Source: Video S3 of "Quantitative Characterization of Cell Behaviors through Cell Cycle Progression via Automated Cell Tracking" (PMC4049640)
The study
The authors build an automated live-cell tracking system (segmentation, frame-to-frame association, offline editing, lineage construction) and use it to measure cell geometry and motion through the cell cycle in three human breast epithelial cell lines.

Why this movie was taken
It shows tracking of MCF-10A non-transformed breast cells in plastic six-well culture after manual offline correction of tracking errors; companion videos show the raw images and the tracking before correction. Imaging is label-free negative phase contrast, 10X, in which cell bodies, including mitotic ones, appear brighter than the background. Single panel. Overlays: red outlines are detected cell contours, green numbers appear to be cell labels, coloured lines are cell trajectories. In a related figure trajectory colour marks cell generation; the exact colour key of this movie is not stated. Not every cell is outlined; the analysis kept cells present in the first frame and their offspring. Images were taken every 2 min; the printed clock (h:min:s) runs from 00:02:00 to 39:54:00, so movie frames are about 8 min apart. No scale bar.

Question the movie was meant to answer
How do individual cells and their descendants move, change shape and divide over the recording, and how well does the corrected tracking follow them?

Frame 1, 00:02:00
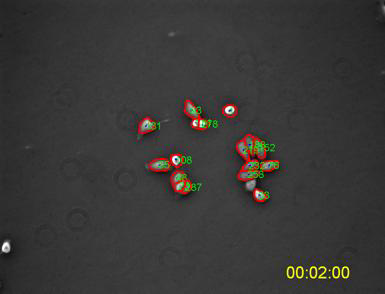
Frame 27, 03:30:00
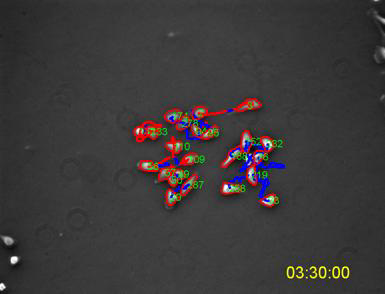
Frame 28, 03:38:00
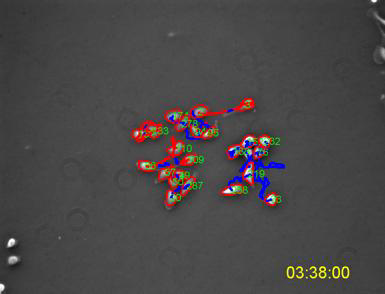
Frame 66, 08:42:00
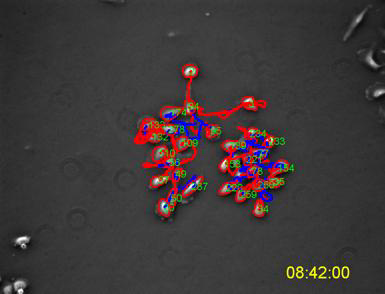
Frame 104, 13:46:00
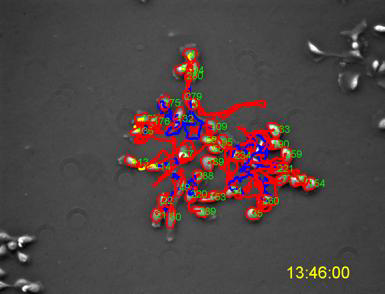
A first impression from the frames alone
Leading MCF-10A lineages appear to divide every 10 to 12 hours, with no obvious slowing as the colony fills. Seen: successive divisions in the leading left-hand lineages fall near the start, about 11:46, 22:00 and 33:06; in the right-hand ones near 04:02-05:38, 15:06, 25:30 and 35:46. Established knowledge: stimulated MCF-10A cells usually take clearly longer, and dense epithelial cells tend to slow. Inference: either this is an unusually fast subset under strong growth-factor drive, or the printed clock underestimates real time. The later rounds come from picked leaders, so the culture mean is probably longer.

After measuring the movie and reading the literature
Breast cells dividing about every twelve hours
In this one 40-hour recording, 120 complete division cycles read from the authors' family trees of non-cancerous human breast cells had a median of about 12 hours, with no strong slowing detected; the paper already draws these times.

The claim is that leading MCF-10A lineages divide every 10 to 12 hours, without slowing. The first half holds; the second is not settled. Timestamps, a second field and a growth-factor or density series were not available, so cause is untested.

The divisions are real. In the unannotated raw movie founders round up, pinch and separate in the first eleven frames, and a left-edge cell does so again near 12 h. The corrected movie shows later rounds at about 22 h and 33-34 h: about 12, 10 and 11 h per round. I did not follow the right-hand series cell by cell.

They are not a special subset of this field. In 17 founder families of Fig. 7D, read by eye, 120 completed cycles have a median of 11.7 h; 70 of 120 last 12 h or less and 50 longer. My raw tracking gives 11.1 h for 93 intervals, but 4 of 12 inspected were wrong and a random-pairing null has a similar median, so it is weak support. A link-free count, about 18 to about 65 cells in 18.5 h, agrees.

Strong slowing is not seen: second- and third-generation medians are 12.3 and 11.8 h, and completed cycles show no trend with birth time or density. But completed cycles alone hide slowing. Measurements that allow for unfinished cycles lean the other way: log-rank p=0.058; 33 of 40 early-born but 32 of 49 later-born cells of known fate divided by 14.7 h; and at least seven branches in Fig. 7D remain undivided 14-18 h after birth at the end. Missed divisions in the crowd could explain the raw-track part. A lengthening of 1-2 h is possible, and near-confluence comes only at the end.

The best explanation is ordinary cycling in rich medium at low density; the role of the medium is inference. Another MCF10A study quotes about 12-20 h, so this is the fast edge. A slow clock is unlikely: Methods and figures agree and motion shows no pauses, but uniform mis-scaling cannot be excluded.

The source already shows the result. Fig. 7D plots the division times and Fig. 7E enlarges a family with divisions near 0.6, 12, 22-23 and 33-34 h. Only an average and a proper slowing test are missing. Figures on segmentation, division shape and motion were not opened. This is an expected, already plotted property from one recording.

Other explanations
(a) Mild late lengthening (1-2 h) is real and hidden by the movie's end: about 40%, compatible with the best explanation. For: log-rank p=0.058, 33/40 versus 32/49 divided by 14.7 h, at least 7 long undivided branches. Against: missed divisions and lost tracks increase in the crowd, and completed cycles show no trend.
(b) Printed clock runs slow: about 7%. Methods state 2-min intervals, figures use the same time axis, and motion is steady, but this rules out pauses only, not uniform mis-scaling. Rounding lasts about 2-4 frames (16-32 min by the clock) and cannot calibrate it, because both would scale together.
(c) False mother-daughter links: under 5% for the general result, as divisions are visible in raw frames and link-free counts agree; but 4 of 12 of my own sampled intervals were wrong.
(d) Selected fast leaders only: disfavoured, since 70 of 120 cycles are 12 h or less.

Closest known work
Nearest: PMC4049640 (the source, opened): same recording, with the division times already plotted in Fig. 7D/E; what is left is only a number (median 11.7 h, 120 cycles) and an inconclusive slowing test. Nearest independent paper: PMC10160022 (opened): MCF10A under a ligand panel, typical division time ~12-20 h; same line, overlapping at the fast end; differs in medium and gives no lineage series in the passages read. PMC5608403 (opened): asynchronous MCF10A, 95.6% divide within 24 h; no cycle length in the passages read. PMC4479605 (opened): MCF10A lineage tracking, no cycle length found. PMC7213986 (opened): no matching passage. PMC11947467 (abstract only): crowding and the epithelial cell cycle, not compared.

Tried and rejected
Colour-pixel counts gave usable yellow and cyan onsets, but red is confounded by contours and green by label text, so green onset was read by eye. Automatic division detection gave spurious short intervals; those under 5.3 h were filtered, and 4 of 12 sampled intervals were still wrong, so the main number comes from the authors' trees. Fig. 7D positions were read by eye from a low-resolution image; unfinished branches were not entered, so its medians are not corrected for censoring. Rounding duration could not calibrate the clock. A search for MCF10A mitosis duration found nothing useful.

